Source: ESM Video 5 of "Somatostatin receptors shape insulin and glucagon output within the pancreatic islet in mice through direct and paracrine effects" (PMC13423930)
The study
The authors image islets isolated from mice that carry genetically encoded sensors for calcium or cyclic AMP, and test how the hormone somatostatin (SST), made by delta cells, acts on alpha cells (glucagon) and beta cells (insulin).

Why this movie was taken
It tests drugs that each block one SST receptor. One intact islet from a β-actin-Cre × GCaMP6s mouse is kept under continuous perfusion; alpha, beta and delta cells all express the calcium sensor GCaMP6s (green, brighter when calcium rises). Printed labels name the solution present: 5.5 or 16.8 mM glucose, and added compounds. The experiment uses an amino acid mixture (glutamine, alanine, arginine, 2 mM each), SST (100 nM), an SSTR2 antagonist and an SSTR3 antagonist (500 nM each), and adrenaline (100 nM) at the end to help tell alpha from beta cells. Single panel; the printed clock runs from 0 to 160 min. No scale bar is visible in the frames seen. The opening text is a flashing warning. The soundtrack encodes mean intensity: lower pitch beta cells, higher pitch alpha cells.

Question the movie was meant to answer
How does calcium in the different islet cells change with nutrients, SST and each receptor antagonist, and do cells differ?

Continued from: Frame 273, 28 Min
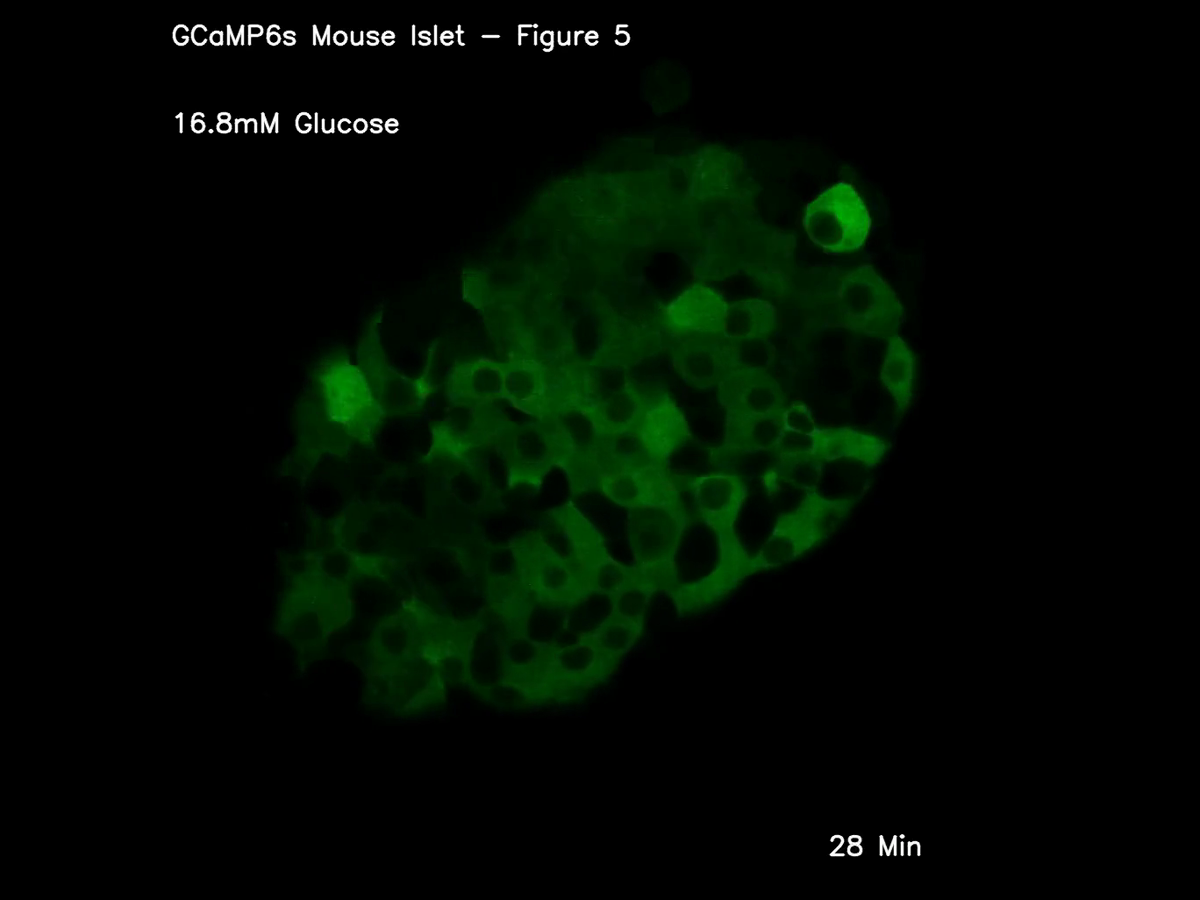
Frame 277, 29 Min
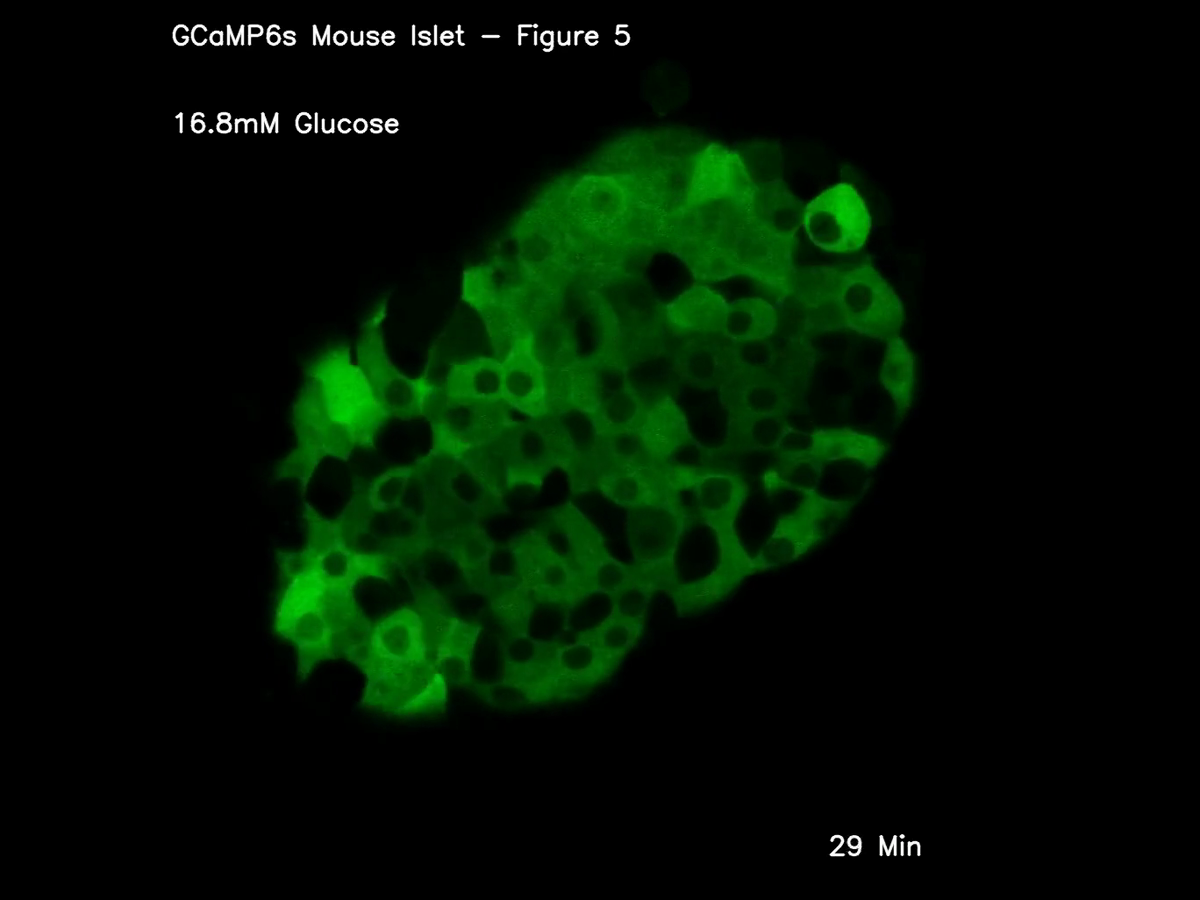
The beta cells start a new active phase almost as soon as the last one ends. The upper flank begins to recover first while the interior of the opposite end is still near its trough. That end then rises steeply, with its edge cells becoming the brightest, all by 29 min. The fall and rebound are quick, but they are one more turn of a rhythm already running: since the first rise ended, this end has peaked about every 2.7 minutes, at 19, 22, 25 and 27 min. A steady cycle of that length fits slow oscillations in which metabolism and calcium-gated potassium currents repeatedly end and restart firing. Faster electrical bursts may ride on each peak but would be missed at this sampling. Recovery in one region may help depolarise the next through gap junctions, while cells in the far interior dim slightly instead, so coordination remains regional.

Just before the steep rise, a small rimmed cell on the far side flares and is dim again by 29, while thin, process-like signal briefly outlines dark cells in the still-quiet end. Such activity outside the beta-cell rhythm suits alpha or delta cells, and the thin processes favour delta cells. Several dark cells again stay silent.

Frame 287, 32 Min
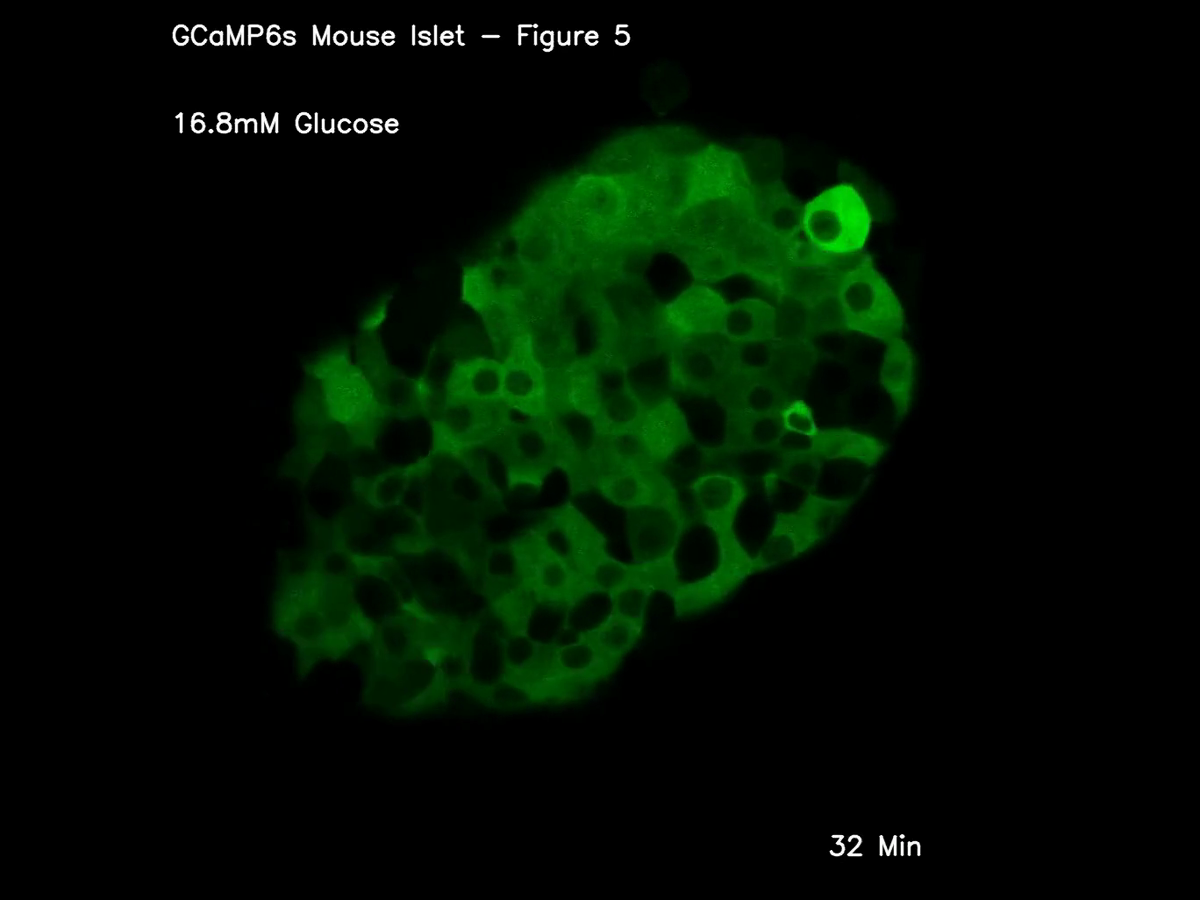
Beta cells at the end that rebounded at 29 min now run a full cycle of their own. They peak at 30, collapse almost to background by 31 and start to recover by 32, while the rest of the islet relaxes only slightly. The border is sharp, with active cells directly beside silent ones, so repolarisation stops there. Coupling across it is probably weak, or the neighbours' depolarising drive is strong enough to resist. Together with the trough near 28-29, this suggests a period of about two to three minutes for this territory, and makes the broader coordination inferred at 28 min look transient.

The large edge cell stays bright with its own region, consistent with local coupling. Thin signal again outlines dark cells in the quiet end as it recovers; it may come from alpha or delta processes, or from the first beta cells to depolarise.

On the far side, a small rimmed cell flares at 30, is dark at 31 and fires again at 32 while its beta neighbours barely change. This repeated, independent spiking strengthens the alpha or delta reading without separating the two.

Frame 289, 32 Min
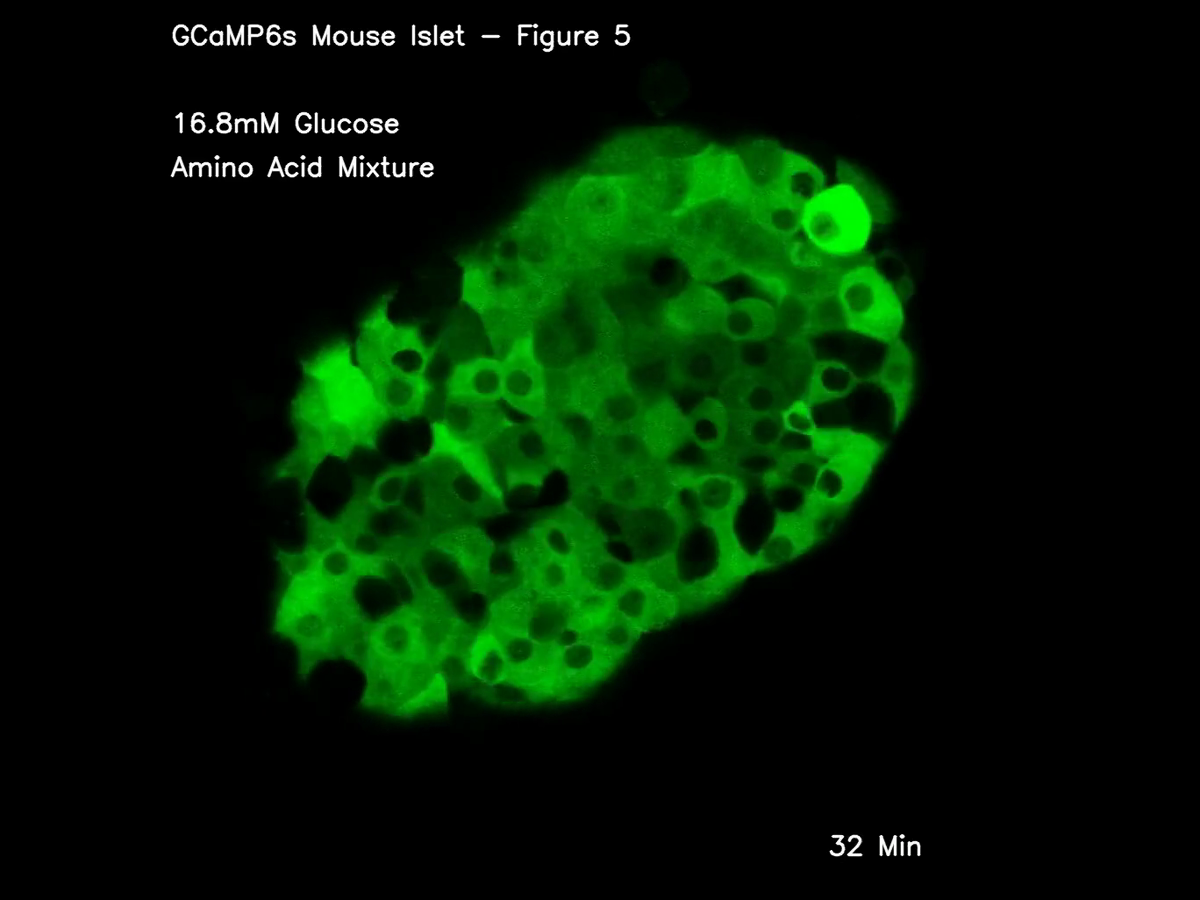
The amino acid mixture now recruits cells that high glucose had left silent. Within the same clock minute, several cells that stayed dark among active beta cells light up as cytoplasmic rims around dark nuclei, mostly near the islet edge, and a wedge-shaped cell and several others brighten inside. Their location and amino acid response suit alpha cells, although some could be delta cells. Arginine probably depolarises them by carrying positive charge inward and alanine by entering with sodium, opening voltage-gated calcium channels. The earlier suggestion that silent cells lacked sensor now looks wrong for these cells; others remain dark.

Beta cells rise too, most steeply in the end territory that was nearly silent. That region was already recovering, so its own cycle and amino acid depolarisation cannot be separated. Part of the opposite interior dims slightly, arguing against a uniform brightness change. The repeatedly spiking rimmed cell stays active but does not visibly surge, so its identity remains open.

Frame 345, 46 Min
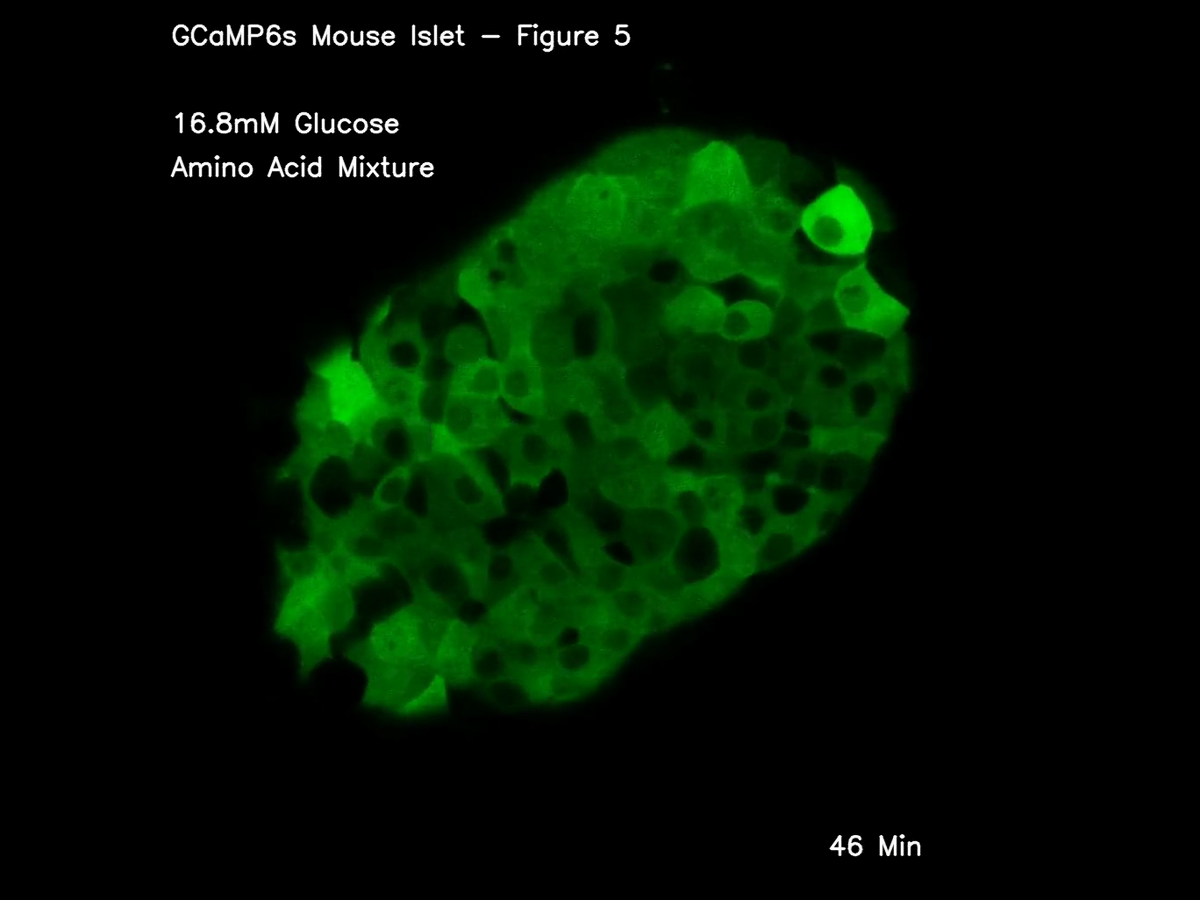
The amino acid response of the putative alpha cells peaks and then declines, although amino acids and high glucose remain present. Seventeen such cells, mostly at the edge but with a few inside, can be followed, and by 33 min all of them show bright cytoplasm around dark nuclei, so missing sensor is now ruled out for each. Their shared plateau lasts about three minutes. About fourteen are still lit at 37 min and eight at 41, and by 46 min three to seven fire at a time in short bursts. Inactivation of voltage-gated channels could end the plateau, and somatostatin from delta cells, themselves driven by glucose and amino acids, may restrain it. Blocking SSTR2 later should test this.

Beta cells rise to their highest mean signal of the experiment just after 32 min, then settle into a more even state. The swings of the end territory shrink to about a quarter of their earlier size, which fits sustained depolarisation damping the slow oscillation. The later decline of about a fifth may reflect adaptation or partly bleaching. The wedge-shaped interior cell continues to rise and fall outside the shared fade; its identity is open.

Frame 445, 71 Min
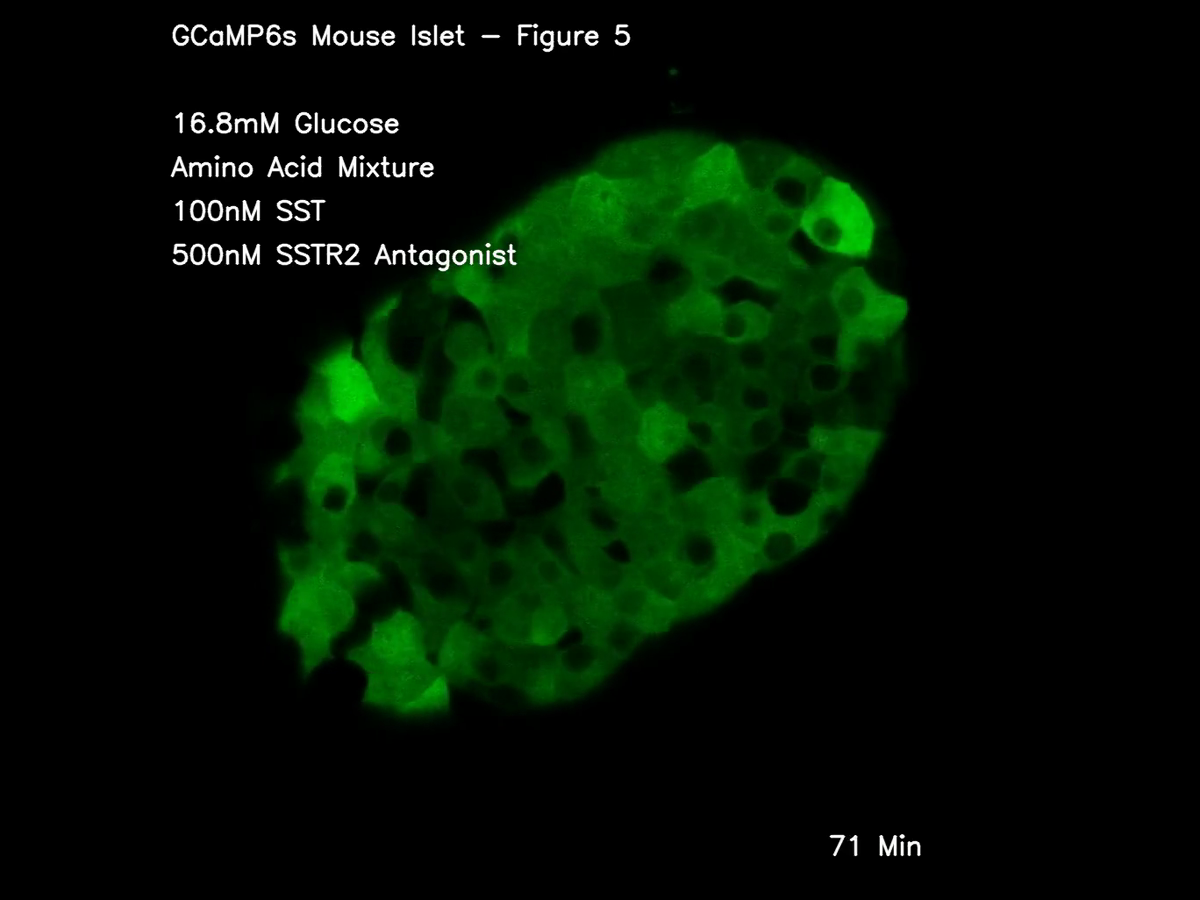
Somatostatin quiets the putative alpha cells and partly restrains the beta cells. Seven of the seventeen followed alpha-like cells are firing just after it arrives at 52 min, none by 56-58, and rarely more than three at once before 67. Mean beta-cell calcium falls by about 30% by 57 min, then partly recovers, and the end territory resumes deep oscillations, now about four minutes long. Gi-coupled potassium current probably lets the beta cells repolarise between bursts again, while strong glucose and amino acid drive keeps them active.

Blocking SSTR2 then releases the alpha-like cells together. Within two minutes of the antagonist at 67 min they light across the islet, thirteen of seventeen at once at 69-70 min and sixteen at some point, many of them whole cells that had been dark. This is a shared response rather than scattered bursts, and it fits other work in which an SSTR2 blocker raised alpha-cell calcium oscillation (PMC7322681). Beta cells rise too, by about 40% in the mean and in every region. SSTR2 on beta cells, or glucagon from the released alpha cells, could explain that. By 71 min beta calcium is already falling while about ten alpha-like cells remain lit.

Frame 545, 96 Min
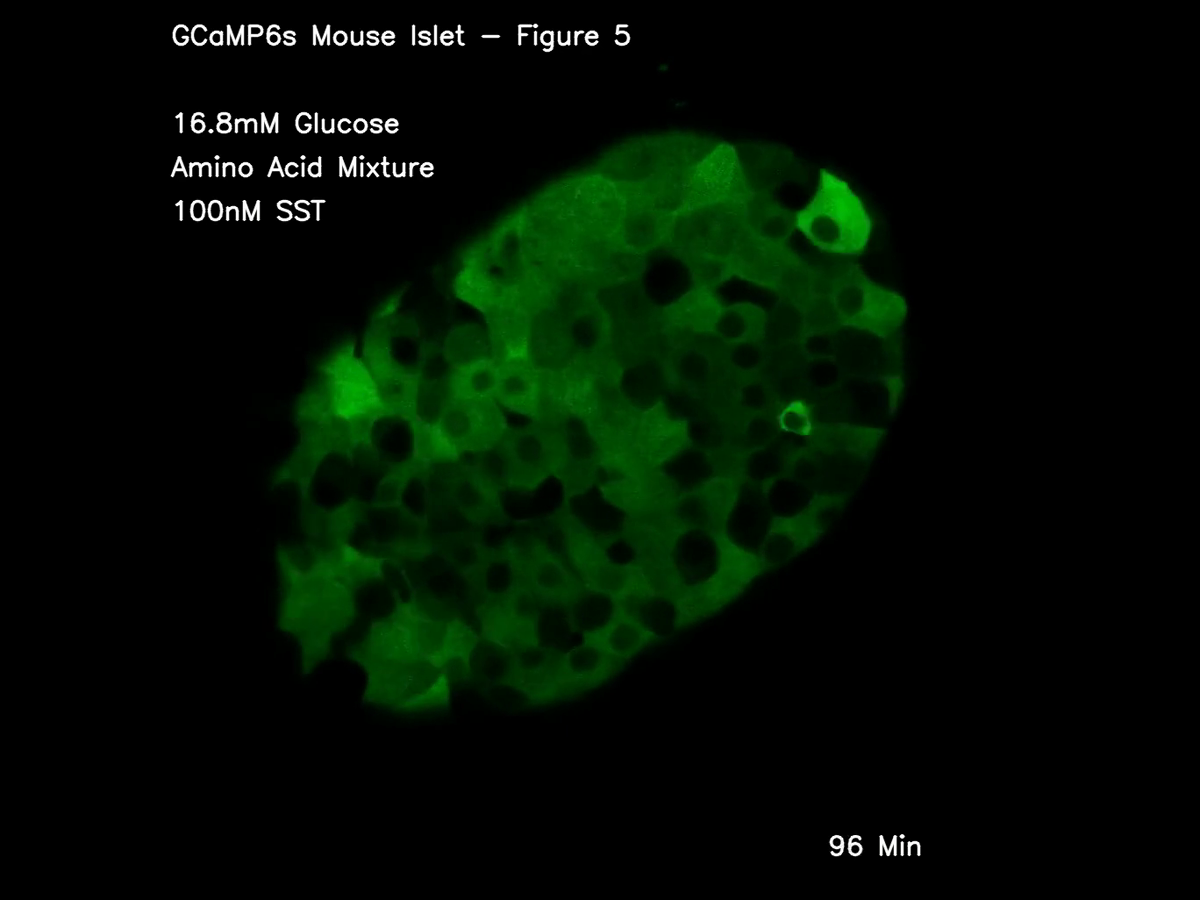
The release under the SSTR2 antagonist is followed by a deep beta-cell trough. Mean beta calcium halves between 70 and 72 min, and the end territory drops almost to its resting level before recovering by 75. Thin processes light in the silent end at 72, so delta cells may be active there and adding somatostatin that acts through other receptors, although the end was also due to fall in its own cycle. The alpha-like cells stay disinhibited more loosely: three to eight of the seventeen fire at most times through 77, including the large side-edge cell, which flickers throughout.

Washing the antagonist away at 77 min, with somatostatin still present, silences them within about two minutes, and until 96 rarely more than two are lit. Release on blocking SSTR2 and silence on unblocking it make SSTR2 the likely brake on these alpha cells.

Beta cells continue at a moderate, slowly declining level, the end territory cycling about every four minutes while the central band hardly changes. The large edge cell rises and falls mainly with its own flank, which supports a coupled beta cell with much sensor. The small rimmed cell keeps spiking every one to two minutes, so somatostatin does not silence every non-beta cell.

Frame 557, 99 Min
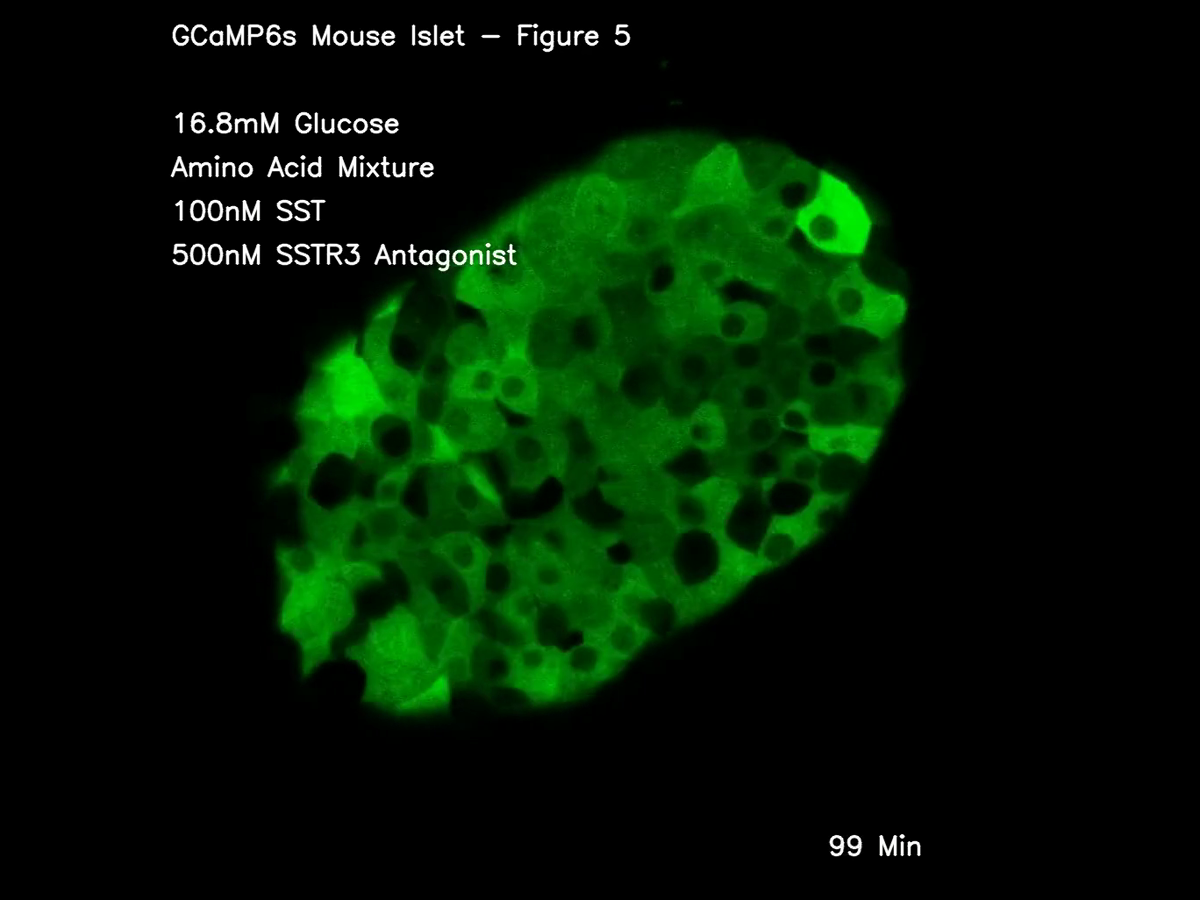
Blocking SSTR3 lifts calcium in both beta and alpha-like cells while somatostatin is still present. Mean beta-cell signal rises by about 70% between 97 and 99 min. The end territory is poor evidence, because its surge falls on its usual four-minute schedule and is little taller than before. The stronger sign is that regions that had been nearly flat rise as well: the lower interior roughly doubles and the central and upper tissue brightens. In other work Sstr3 is the main somatostatin receptor transcript in mouse beta cells (PMC5016554), and an SSTR3 blocker reduced somatostatin's suppression of insulin (PMC10478741). Losing that Gi signal probably reduces potassium current and frees calcium channels, so glucose-driven depolarisation admits more calcium.

Six to ten of the seventeen alpha-like cells are also lit at 97-99, after twenty minutes of near silence. Mouse alpha cells express Sstr3 as well as Sstr2 (PMC5016554), though imperfect drug selectivity or signals from the beta cells could also release them. The last change of solution, back to somatostatin alone, silenced these cells, so a flow artefact is unlikely. The small rimmed cell brightens and fires more continuously, while several dark cells stay silent.

